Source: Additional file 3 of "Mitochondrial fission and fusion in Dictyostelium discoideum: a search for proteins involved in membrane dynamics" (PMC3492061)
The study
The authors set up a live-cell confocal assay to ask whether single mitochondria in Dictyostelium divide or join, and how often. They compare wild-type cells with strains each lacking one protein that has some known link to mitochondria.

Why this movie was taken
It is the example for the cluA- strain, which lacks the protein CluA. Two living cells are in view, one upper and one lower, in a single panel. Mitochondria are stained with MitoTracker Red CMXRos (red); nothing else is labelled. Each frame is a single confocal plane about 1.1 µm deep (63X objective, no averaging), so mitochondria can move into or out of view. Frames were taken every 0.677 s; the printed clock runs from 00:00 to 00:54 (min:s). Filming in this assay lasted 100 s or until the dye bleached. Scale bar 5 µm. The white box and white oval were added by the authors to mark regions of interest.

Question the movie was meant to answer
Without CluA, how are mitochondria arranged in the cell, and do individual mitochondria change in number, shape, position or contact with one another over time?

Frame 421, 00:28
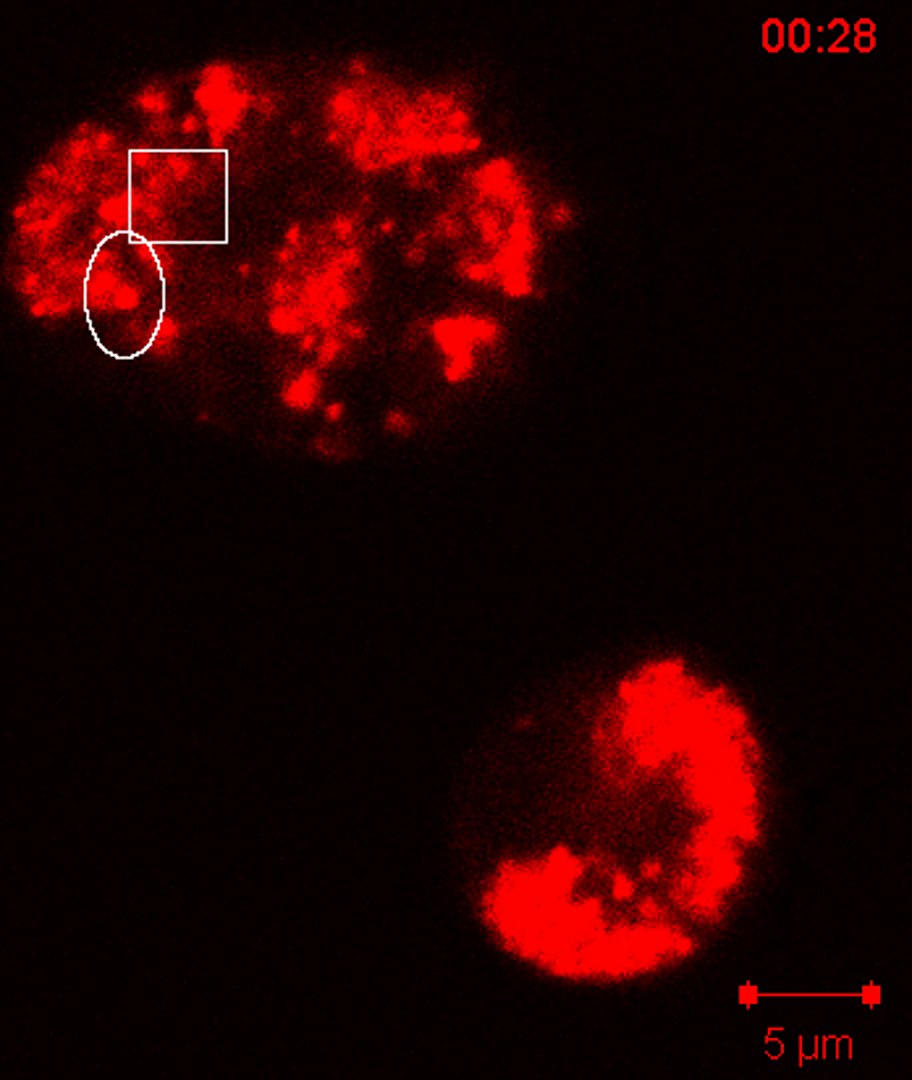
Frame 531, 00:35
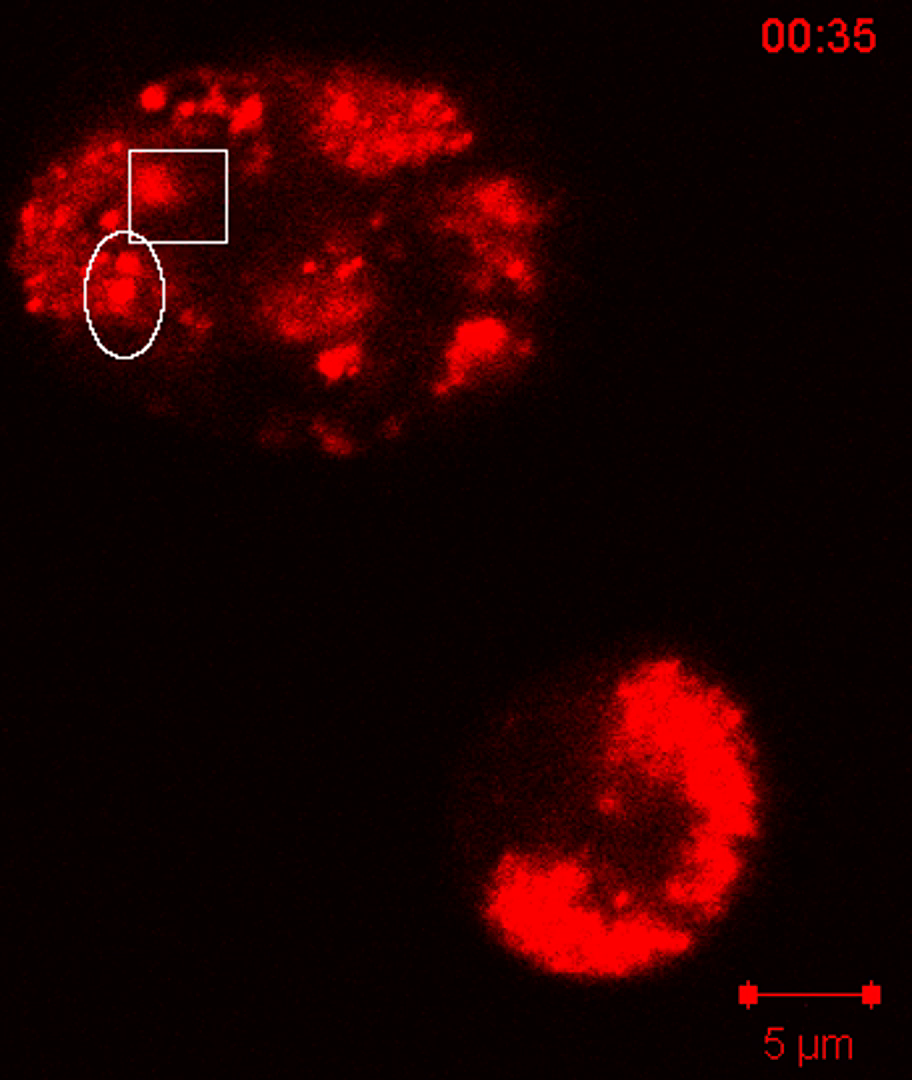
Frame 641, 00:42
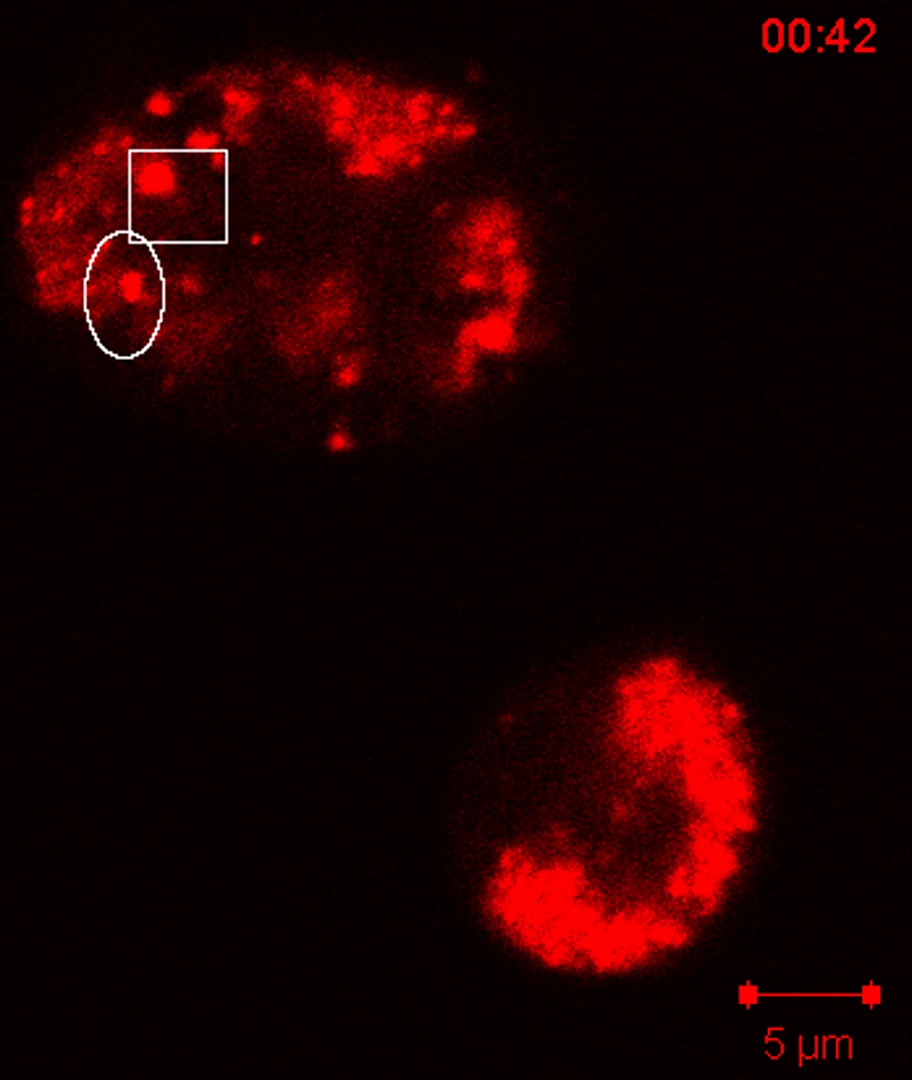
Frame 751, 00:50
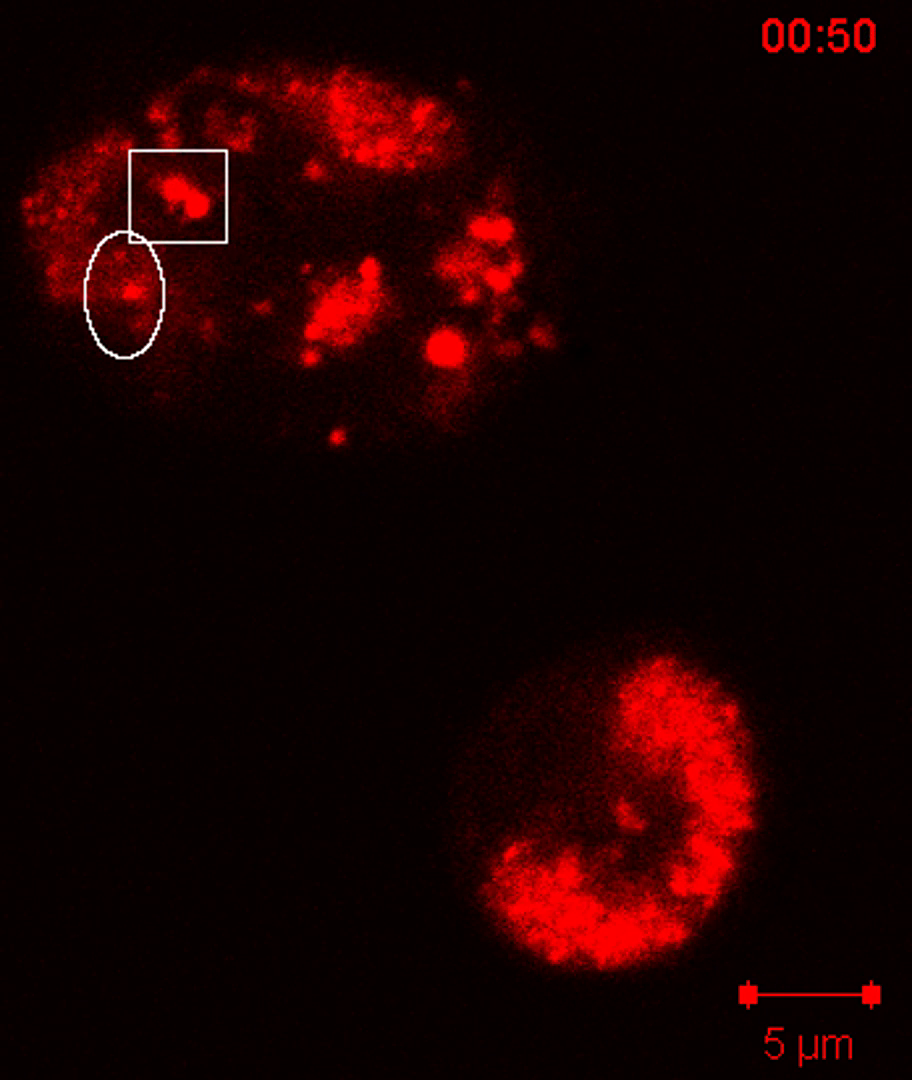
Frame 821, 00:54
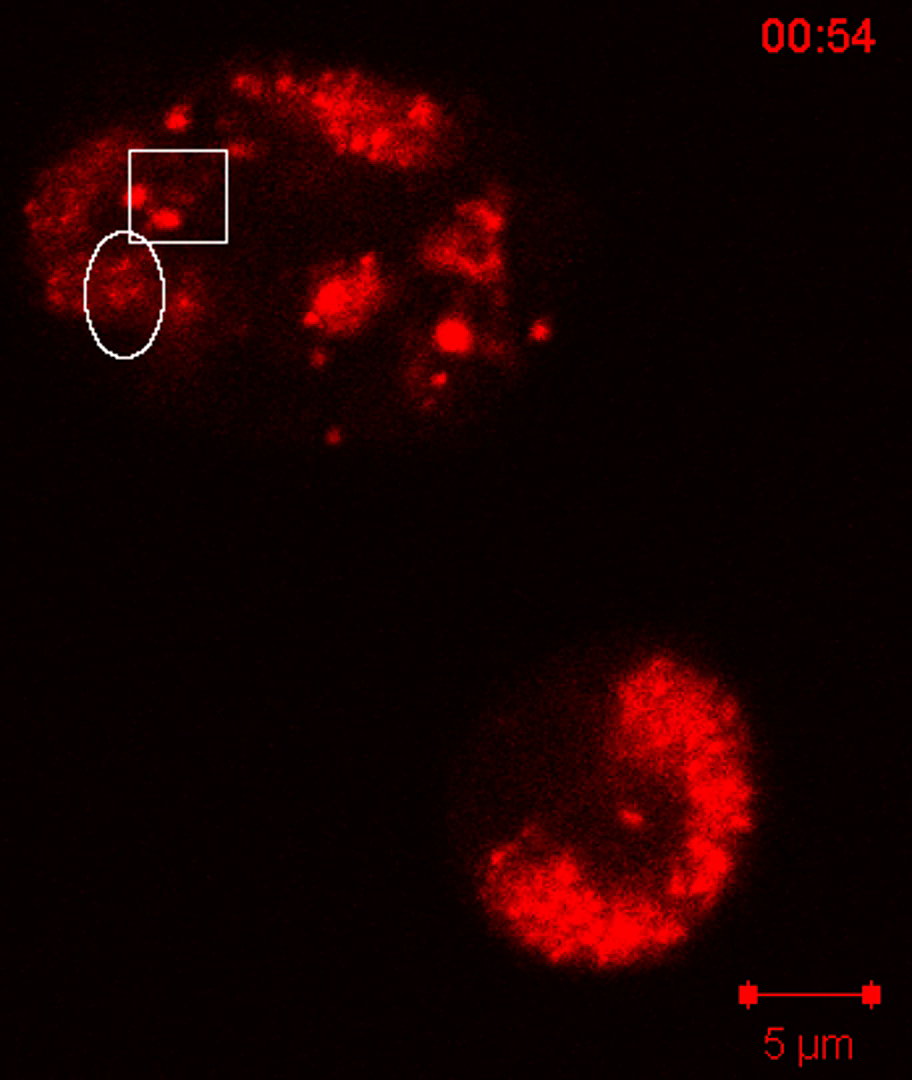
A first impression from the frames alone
A compact mitochondrial body becomes two-lobed and separates into two round mitochondria joined briefly by a thin bridge. Seen: a single rounded body at 00:48 is two-lobed by 00:49-00:50. By 00:51 it is two similar round bodies with a faint bridge, which is largely gone by 00:53, and both then shift toward the nearby flank. A bridge that thins and breaks is what a division neck would give. The visible signal also rises as the body opens out, and the same body had stretched at 00:44-00:45 and rounded up again, so a touching or strand-linked pair turning into the plane remains possible. Earlier work cited in the notes describes membranous strands between mitochondria in this mutant, so the bridge could be such a strand parting without division.

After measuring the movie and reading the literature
One mitochondrial spot becomes two: authors' marked example
In one amoeba lacking CluA, a bright mitochondrial spot turns into two round spots within about five seconds; the authors boxed and labelled this as a division, and the movie cannot tell a division from two touching mitochondria turning into view.

What cannot be settled comes first. Whether one mitochondrion divided needs volume imaging or a matrix-sharing test, and this movie has one plane, one dye and clipped pixels. The one continuity test I could run, comparing the gap with the blur expected from two bright neighbours, failed its control at close range: it missed a link visible by eye in 0 of 4 midA- frames, and a synthetic link was only borderline at frame 771. Its null there carries no weight.

What is seen is one event, in one of two cells, in one cluA- movie. A round body about 1.35 µm wide at frames 721-731 becomes two lobes by 751 and two bodies about 1.05 µm wide by 771; they are apart by 801. The span holds 11 independent images, because the file repeats each one. A bridge that thins and breaks is not established. A faint link stands above the control in 2 of 6 frames, 801 and 811, after the bodies are apart, where the test does work.

Several measurements favour a touching pair turning into the plane. The second lobe first appears dim and blurred beside a sharp body at 741. Visible signal rises 36% while the cell is flat. The same body was already large and lobed at 671-681 before closing to a compact spot. The two bodies return from 1.45 to 1.08 µm before parting again. Others favour division: the area gain is near the 1.26-fold expected for one sphere becoming two equal ones, and the faint late link suits a neck or strand better than simple touching. I give a turning pair about 50%, fission 35%, a strand-linked pair 13%.

Nothing here is new. The legend to this file says that the box marks a fission event at 48-52 s, and the text says that such events occur in the top cell only. Figure 3 plots the rate. Bodies also come apart in the authors' boxes in all four other movies opened, one box each, so it is not special to cluA-. The Methods exclude cases with earlier out-of-focus mitochondria, and this body was blurred or lobed a few seconds before. That is a caution about this one example and not about the published rates. The idea of connected, unfinished pairs is in the Discussion, and strands are cited in PMC4801864.

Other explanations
1. True fission of one mitochondrion, the authors' reading (about 35%). For: a single rounded body, then near-equal lobes with area gain near the geometric value; a weak late residual link (2 of 6 frames); matches the authors' stated window. Against: asymmetric, blurred first appearance of the second lobe and the earlier lobed state. The authors' rule excludes cases with out-of-focus mitochondria visible beforehand, and this body was blurred or lobed within the preceding 3-9 s.
2. Two mitochondria linked by a membranous strand, parting without division (about 13%). For: strands in cluA- are reported by Fields 2002, as cited in PMC4801864; weak residual link at 801 and 811 and the re-approach. Against: the link is faint, and similar partings occur in four other strains, so a cluA- strand is not needed.
3. Display clipping or bleaching alone (about 2%). For: 40-60% of body pixels are clipped in most frames. Against: the lobes move from 1.1 to as much as 1.9 µm apart.

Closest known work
Nearest: PMC3492061 (opened), the source itself: same movie, box and seconds, called fission. What is left is only that the legend does not mention the earlier lobed state or the re-approach.
PMC4801864 (opened at passages): same lab and assay, including cluA-; cites Fields 2002 for thin strands between cluA- mitochondria; scores fission when one visible organelle splits and excludes 'drive-bys'.
PMC8948191 (opened at passages): fly Clueless and mammalian CLUH promote Drp1-driven fission; other organisms.
PMC3359327 (opened at passages): HeLa/MEF 'kiss and run' sequences, with matrix photoactivation as the test missing here.
PMC7016976 and PMC10998583: search abstracts only.
Fields 2002 was not found by search and not read.

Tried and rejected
Signal conservation as a test of fission: rejected because of clipping. Area as a test: fits both fission and rotation. Bridge against a halo control: insensitive at close range, with 0 of 4 midA- frames detected and a synthetic 40-level link borderline at 771, so its null there is discarded. Splicing or irregular repeats: none. Bleaching as the cause of the signal change: rejected. cluA- specificity: rejected, as partings occur in 4 of 4 other movies. The oval in this movie also shows small bodies touching and parting within seconds.

